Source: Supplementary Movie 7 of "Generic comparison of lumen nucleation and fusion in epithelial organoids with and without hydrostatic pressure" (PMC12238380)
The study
The authors compare how fluid-filled lumens appear and change over time in three cultured systems: MDCK cysts, mouse pancreatic spheres and an epiblast model made from mouse embryonic stem cells. They grow them from controlled starting cell numbers in microwells under Matrigel, and combine imaging, mechanical perturbation and simulation.

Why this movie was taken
It is the epiblast example in a live-imaging comparison of the three systems; the text describes these as starting from 8 cells. Epiblasts (R1 mouse ES cells in differentiation medium) were imaged from day 2. No perturbation is mentioned for this movie. Single greyscale panel: SiR-actin, a live dye for F-actin (brighter means more F-actin). Spinning-disk confocal, 63x objective. Printed clock in hh:mm, 00:00 to 10:30; 43 frames imply about 15 min per frame, although the methods state 30 min. Scale bar 10 µm. Whether frames are single planes or projections is not stated.

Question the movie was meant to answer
How do the lumens, the surrounding cells and the overall outline of an epiblast behave over about 10 h?

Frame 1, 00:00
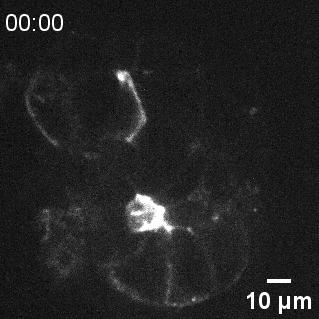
Mouse ES cells in this epiblast model build a polarised, pluripotent epithelium. In mouse ES cells embedded in Matrigel, matrix contact orients the cells, which collect F-actin, active myosin and podocalyxin at a shared apical surface, constrict there into wedges and open a lumen between them [PMC3991392]. Fluid entry, tension in the apical cortex and cell division then probably set the lumen's size and shape. The movie asks how lumen, cells and outer contour change together over about 10 h without perturbation. SiR-actin reports F-actin only, so fluid pressure and tension must be inferred.

At day 2 the cells are already polarised. F-actin is by far densest in an irregular, angular domain about 20 µm across, most likely the apical cortex around a small lumen, with dimmer space and a bright strand inside. Below it, tall cells with faint lateral borders run from this domain to a smooth, rounded basal edge, as in a rosette. The angular rim suggests a lumen shaped by its cells' apical surfaces rather than rounded out by pressure, though one frame cannot prove that.

A second actin-rich surface, bent and about 30 µm long, lies farther up, beside a faintly outlined rounded region. It may be another apical surface or slit-like lumen, or a strong cell border; whether it belongs to the same epiblast is unclear.

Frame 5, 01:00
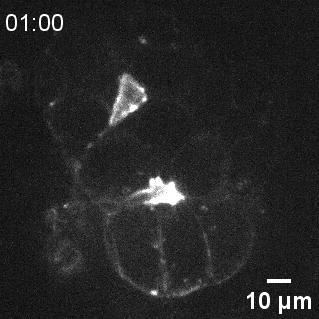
The epiblast now appears to hold two separate lumens, each bounded by its own F-actin-rich apical cortex. The upper bent surface is replaced within 15 min by a closed rim around a dimmer space, which then shortens to a triangle about 20 µm long. This favours the earlier lumen or apical-slit reading over a simple cell border. The slit may have opened, but so fast a change could also be tissue rotating or shifting through the focal plane.

A cell border runs from the triangle's lower corner to a junction at the outer contour, so the cells around this lumen probably belong to the same epithelium as those below. The lower apical domain flattens more gradually, loses most of its dim interior and keeps jagged edges with tapering actin strands. Its apical surfaces are probably folding together under actomyosin tension, although a tilted section could look similar. Neither lumen rounds up, as strong pressure would favour, while the tall cells beneath keep their rosette arrangement and smooth basal edge.

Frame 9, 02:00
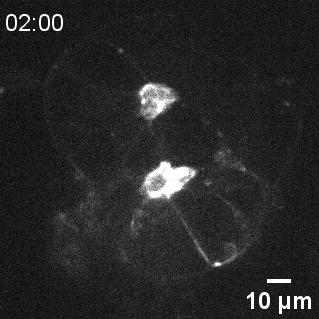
The two lumens stay separate, but each becomes more compact and they draw closer, their centres going from roughly 40 to 33 µm apart. The upper lumen loses its tapered corner between 01:15 and 01:30, ending as a rounded polygon about 15 µm across. The lower one spreads sideways from 01:30, then shows a dim pocket and a smaller one beside it, divided by dense F-actin. The apical folding suggested earlier was therefore reversible, or partly a tilted view of the lumen.

The rosette cells meanwhile swing around the lower lumen: their lateral borders turn from upright to oblique, carrying the basal ends round. Epithelial rotation, perhaps driven by basal traction on Matrigel, would explain this; drift of the whole structure would not by itself tilt the borders, but tumbling could.

A faint border now runs from the upper lumen toward the lower one, and the outer contour pinches inward on the right, suggesting two lobes, each around its own lumen. SiR-actin shows no open channel between them.

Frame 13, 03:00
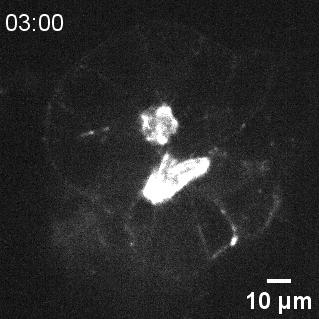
The two lumens close most of the distance between them without joining: the actin-poor gap separating their apical cortices falls from about 18 to 3 µm, nearly all of it by 02:45, and their centres go from about 34 to 23 µm apart. The upper lumen does most of the travelling, about 11 µm inward, while the lower one extends a tapering actin-rich arm toward it from 02:30, roughly along the faint border seen earlier. Cells between them are probably thinning or rearranging, and the apical domain may be spreading along their shared contact, although tumbling could foreshorten the gap.

The lower lumen also lengthens from about 23 to 31 µm and loses its round pocket, leaving a slit-like space between dense cortices. The upper one stays about 15 µm wide but turns scalloped, as if each cell's apical surface bulges inward under tension against little pressure.

The rosette stops swinging round. From 02:15 a bright basal actin focus shifts by less than 10 µm, and one lateral border tips nearly upright at 02:30, then lies oblique again by 03:00. The earlier turn was therefore an episode rather than sustained rotation, followed by rocking or tumbling. The two lobes persist.

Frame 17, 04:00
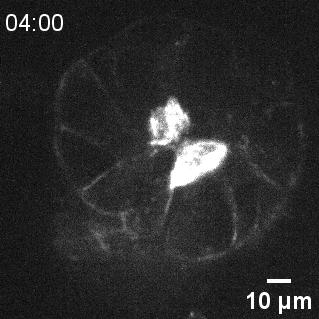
The two lumens come into apparent contact yet remain separate compartments. The actin-poor gap between their apical cortices holds at about 4 µm at 03:15, then narrows until the rims nearly abut at 03:45, bridged by weak F-actin that is clearer at 04:00, with centres about 20 µm apart. Dense actin still divides their dim interiors, so fusion would need this partition to open, and no opening shows here. Overlap in depth could mimic contact.

The lower lumen's arm does not become the connection: it is absorbed into a broader apical edge by 03:30, so my suggestion of apical spreading along it loses support. Instead, by 03:45 this lumen has become a wedge whose sharp corner continues into a lateral border, probably where cell junctions pull against a weakly pressurised lumen.

Clearer lateral borders at 04:00 fan outward from the paired lumens; one runs from a basal junction toward their meeting point. This looks increasingly like one epithelium with two apical foci, though a shifted plane may have revealed it.

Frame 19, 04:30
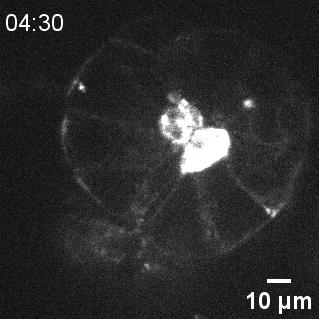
The two lumens press together along a broader contact, but dense F-actin still separates their dim interiors, so fusion is not evident. Their centres close from about 20 to 15 µm, and the abutting rims now leave almost no gap.

The two lumens now differ in shape. After 04:15 the upper one becomes a rounded ring about 17 µm wide, its dim space split by a dense actin strand. Fluid pressure may now balance its cortical tension better, or a different section may be in view; either way, "neither rounds up" no longer fits. The lower lumen shortens into a stubby polygon whose corners still meet lateral borders, its dim space reduced to a pocket beside the contact. Its apical cortex is probably contracting, although signal saturation could hide a narrow lumen.

From 04:00 to 04:30, the rosette's lateral borders shift their basal ends the same way around the epiblast, by roughly 10–15° in each 15 min, which suggests renewed local rotation or tumbling. The borders are evenly spaced, so matching them from frame to frame stays somewhat ambiguous.

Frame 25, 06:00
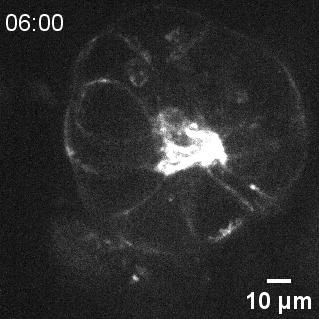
The two lumens now appear to be merging into one compartment. The lower lumen's dim pocket widens from about 5 to 10 µm by 05:00, so its apical cortex was not simply contracting closed as I suggested. By 05:15 a single outline encloses both apical domains, and the dense partition then breaks into strands around an irregular dim space. Cells at the contact are probably remodelling their junctions and withdrawing their apical surfaces, but lumens overlapping in depth could look similar, and fluid continuity is unproven. The combined domain stays jagged, suggesting that fusion does not require strong inflation. The former upper rim fades by 06:00, through actin loss or a shift out of focus.

Beside it, a flank cell appears rounded by 06:00, its border about 25–30 µm across and separated from much of the outer contour. Mitotic rounding would look like this, though no chromosomes are labelled.

Lateral borders beneath the lumen sweep their basal ends about 15° one way from 05:30. A basal actin focus had barely moved between 04:45 and 05:45, flank borders do not follow the sweep, and the lumen's lower edge does not turn with it. This favours cells shifting past one another over rigid in-plane tumbling. The epiblast stays about 100 µm wide.

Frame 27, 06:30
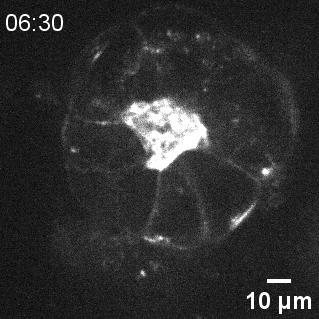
The epiblast now keeps one joined apical compartment, which strengthens the case for merging. The upper part brightens again and stretches outward at 06:15, making the domain about 40 µm long, then both parts share one angular outline by 06:30. The upper rim's fading was therefore temporary, probably a focus change rather than lasting actin loss. The former partition is no longer traceable; mottled F-actin surrounds several small dim gaps. This could be a folded, poorly inflated lumen or a grazing view of its apical cortex, so fluid continuity remains unproven.

The stretched tip reaches the place of the rounded cell. That cell's outline is gone by 06:15, when a smaller round profile about 15 µm wide touches the tip, and by 06:30 an actin-rich lateral border runs from the same lumen corner toward the outer contour, across the cell's former position. The cell may have divided, its daughters building a new junction, but no furrow is visible and a shifted section could expose an older border.

Beneath the lumen, basal ends sweep on by about 12–20° and the lumen's lower edge tilts the same way, so epithelium and lumen may turn together there. On the flank beside the rounded cell a basal focus stays put, so the turn looks regional. Basal F-actin patches may mark sites of traction on Matrigel, though passive turning is possible.

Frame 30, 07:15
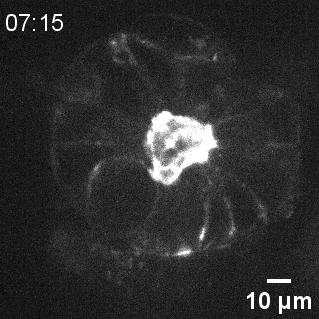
The epiblast consolidates its joined apical domain into a more compact, better-defined compartment. By 06:45 the upper flank has drawn inward, reducing the domain's width from about 37 to 29 µm, and its height stays near 30 µm. From 07:00, elongated dim gaps appear within the mottled F-actin, and by 07:15 a bright scalloped cortex encloses a larger dim space still crossed by strands, plus a small pocket in the lower corner. Cells may be dismantling the remnants of the partition while fluid collects between them, but a more central optical section through a folded lumen would look similar.

The coordinated rotation largely stalls: the lumen's lower edge hardly turns, and borders shift only locally. By 07:15 the rosette shows closely spaced lateral borders with F-actin concentrated near their basal ends, perhaps where neighbours are under tension. One cell beside them shows a rounded outline with a brighter outer cortex; mitotic rounding is possible but unproven. The epiblast remains about 100 µm wide, so this remodelling is mainly internal.

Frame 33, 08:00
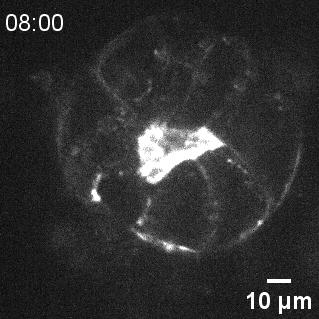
The epiblast's joined apical domain changes from a compact shape into a flatter wedge: its width goes from about 30 to 36 µm and its height from about 30 to 25 µm. The dim interior opens through 07:45, then is smaller at 08:00, so steady fluid accumulation is not supported. From 07:30 the side corner sharpens where a lateral border meets it, consistent with junctional tension against weak pressure. The lower pocket becomes a triangular tip, then shortens by 08:00; a dense actin bar still separates it, so the merged lumen may remain partly subdivided.

Beneath the lumen, a broad cell with bowed borders replaces the closely spaced rosette borders, and its apical end fits the lumen's concave edge. The cell may be pushing inward, although a changed section is likely to contribute. F-actin extends along its basal edge, perhaps reflecting contraction or matrix adhesion. The neighbouring rounded cell's cortical actin condenses into a basal focus, but no division is visible. By 08:00, the far side looks lobed again.

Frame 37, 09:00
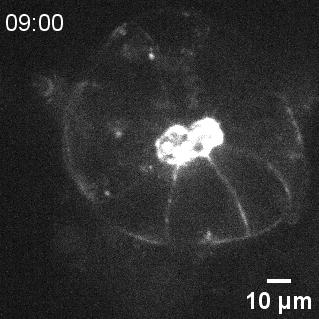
The epiblast contracts its joined apical domain and recasts it as two rounded lobes: width falls from about 36 to 28 µm and height from about 25 to 20 µm. Dense F-actin and an outer cleft divide the lobes by 09:00, with small dim pockets on both sides. My merging reading should therefore be held more loosely; the apical domains share one outline, but a septum may persist, or a shifted plane may reveal it.

The lower tip first opens into two actin prongs at 08:30, then retracts to a thin spike running into a lateral border. Apical actomyosin is probably pulling in this side pocket while junctions keep it anchored. Shrinking dim space gives no sign of net inflation.

The rosette borders beneath fan out as their basal ends sweep one way, one by about 20 µm. The strong basal actin strip shrinks and fades, perhaps as matrix traction relaxes. The neighbouring cell's actin focus stays nearby and weakens without visible division, so mitotic rounding gains no support.

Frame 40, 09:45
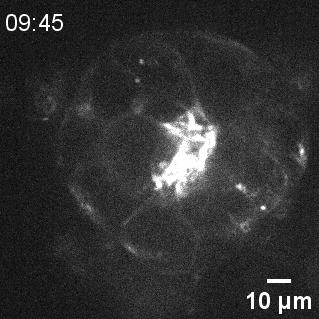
The epiblast recasts its two-lobed apical domain as a stretched, angular compartment, mostly after 09:15. Its height grows from about 24 to 37 µm while its width stays near 26 µm, and prongs replace the rounded lobes. By 09:45 a central dim pocket is visible, with strands separating it from smaller gaps in an upper triangular extension. The two-lobed form was therefore transient, weakening it as evidence for a stable septum, but a continuous lumen is still not shown. Junctional pulling on a weakly inflated lumen would fit this shape; a changed optical section may exaggerate it.

The domain's long axis turns by about 35° through 09:30. A neighbouring lateral border turns in the same sense, but its basal end moves only about 15° around the epiblast, and a basal actin streak on the other side stays nearly in place. Reshaping of the lumen therefore probably adds to any joint rotation of lumen and epithelium. By 09:45 a rounded cell border faces the lumen's concave flank, so that cell may be indenting it apically. The opposite side's border breaks into bright actin foci, through junction remodelling or tilt. The lower contour bulges locally, yet the epiblast stays about 100 µm across.

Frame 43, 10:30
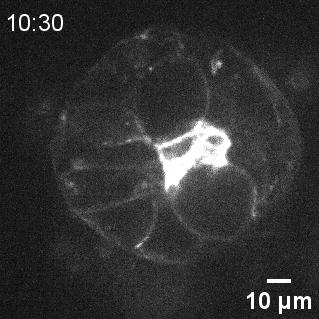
The epiblast ends the movie with a compact, angular lumen whose edges are set by the cells around it. At 10:00 a rounded cell about 30 µm across still presses into the lumen's concave flank, supporting the earlier indentation reading. By 10:15 its outline is gone, and two roughly aligned actin-rich segments, one from the lumen and one from the outer contour, cross its former place with a gap of about 14 µm between them. By 10:30 the inner segment is longer, about 20 µm, and a straight actin-rich rim closes the lumen's recess into a pocket about 12 µm long. The cell may have divided, with a furrow or new junction growing between daughters and the apical bulge lost, although a shifted plane could also expose an older border and a covered space. Dense F-actin still separates this pocket from a smaller one, so fluid continuity remains unproven.

Beneath, another round cell persists from 10:00 and makes the lumen's lower edge concave. Mitotic rounding is possible, but this cell shows no furrow. Such bulging suggests that lumen pressure is too weak to flatten the cells, while lateral borders meet the main corners, where junctions probably pull.

The epiblast stays about 100 µm wide. Over 10 h its apical domains came together and reshaped repeatedly, without evident sustained inflation.

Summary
Epiblast-model cells build lumens by gathering F-actin at shared apical surfaces. Fluid pressure, cortical tension and junctions probably then set lumen shape, though SiR-actin shows only F-actin. At 00:00 one clear apical domain sits above rosette-like cells, with a second actin-rich surface farther off; by 01:00 both look like lumens. The gap between them falls from about 18 µm at 02:00 to 3 µm by 03:00, mainly because the outlying lumen moves inward, and they touch by about 04:00, divided by dense actin. From 05:15 one outline encloses both, and the partition breaks into strands by 06:00. The joined domain stays within about 10 µm of the epiblast's centre and changes form without sustained inflation: compact at 07:15, a wedge at 08:00, two-lobed at 09:00, stretched at 09:45 and angular at 10:30, beside rounded cells. Cortex included, it fills only about 6–8% of the section, with no lasting upward trend. Lateral borders meet its corners. Two pockets remain at the end, so the apical domains joined, but continuity of their fluid is unproven. Focus shifts may account for some shape changes.

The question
Partly answered. The lumens start separate (01:00–03:00), come together (04:00–05:15) and share one apical outline thereafter, but stay small, angular and changeable (06:00, 08:00, 10:30). This fits the authors' legend, which describes lumen fusion by centripetal motion at low lumen occupancy. Surrounding cells shift, turn regionally and bulge against the lumen. The epiblast stays about 100 µm wide once its contour is traceable; its lobes at 08:00 give way to a rounder outline at 10:30, while the lumen remains irregular. Lumen shape and outer shape are therefore not tightly matched. The movie cannot prove fluid fusion, measure pressure or volume, or show how typical this epiblast is, because it offers one actin channel, one sample and an uncertain focal plane.

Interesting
First, part of the epithelium turns in episodes: borders beneath the lumen sweep one way around 01:15–02:00, 04:00–04:30, 05:30–06:30 and 08:30–09:30, while basal actin foci on the flank hold still in the last two. Traction on Matrigel could drive this, or tumbling. Moderate confidence in turning, low in cause. Track nuclei and matrix beads in 3D, then inhibit Rac or integrin adhesion.

Second, basal F-actin patches appear and fade (06:00, 08:00, weaker by 09:00). They could be adhesions, or contractions that reshape the outline. Low to moderate confidence. Image paxillin and myosin with beads for traction.

Third, cells round up beside the lumen (06:00, 07:15, 10:00), and twice an actin-rich border crosses the rounded cell's place within 15–30 min (06:30, 10:15). These may be divisions that remodel a weakly pressurised lumen; in pancreatic organoids, low pressure with fast proliferation gives complex lumen shapes [PMC12807866]. High confidence in roundness, low to moderate in division. Add a histone reporter, block mitotic entry and puncture the lumen. By the scale bar the round cell persisting at 10:30 is about 34 µm wide, surprisingly large for mouse ES cells, so membrane and nuclear labels should check for hidden borders, and the calibration behind all my sizes needs checking.

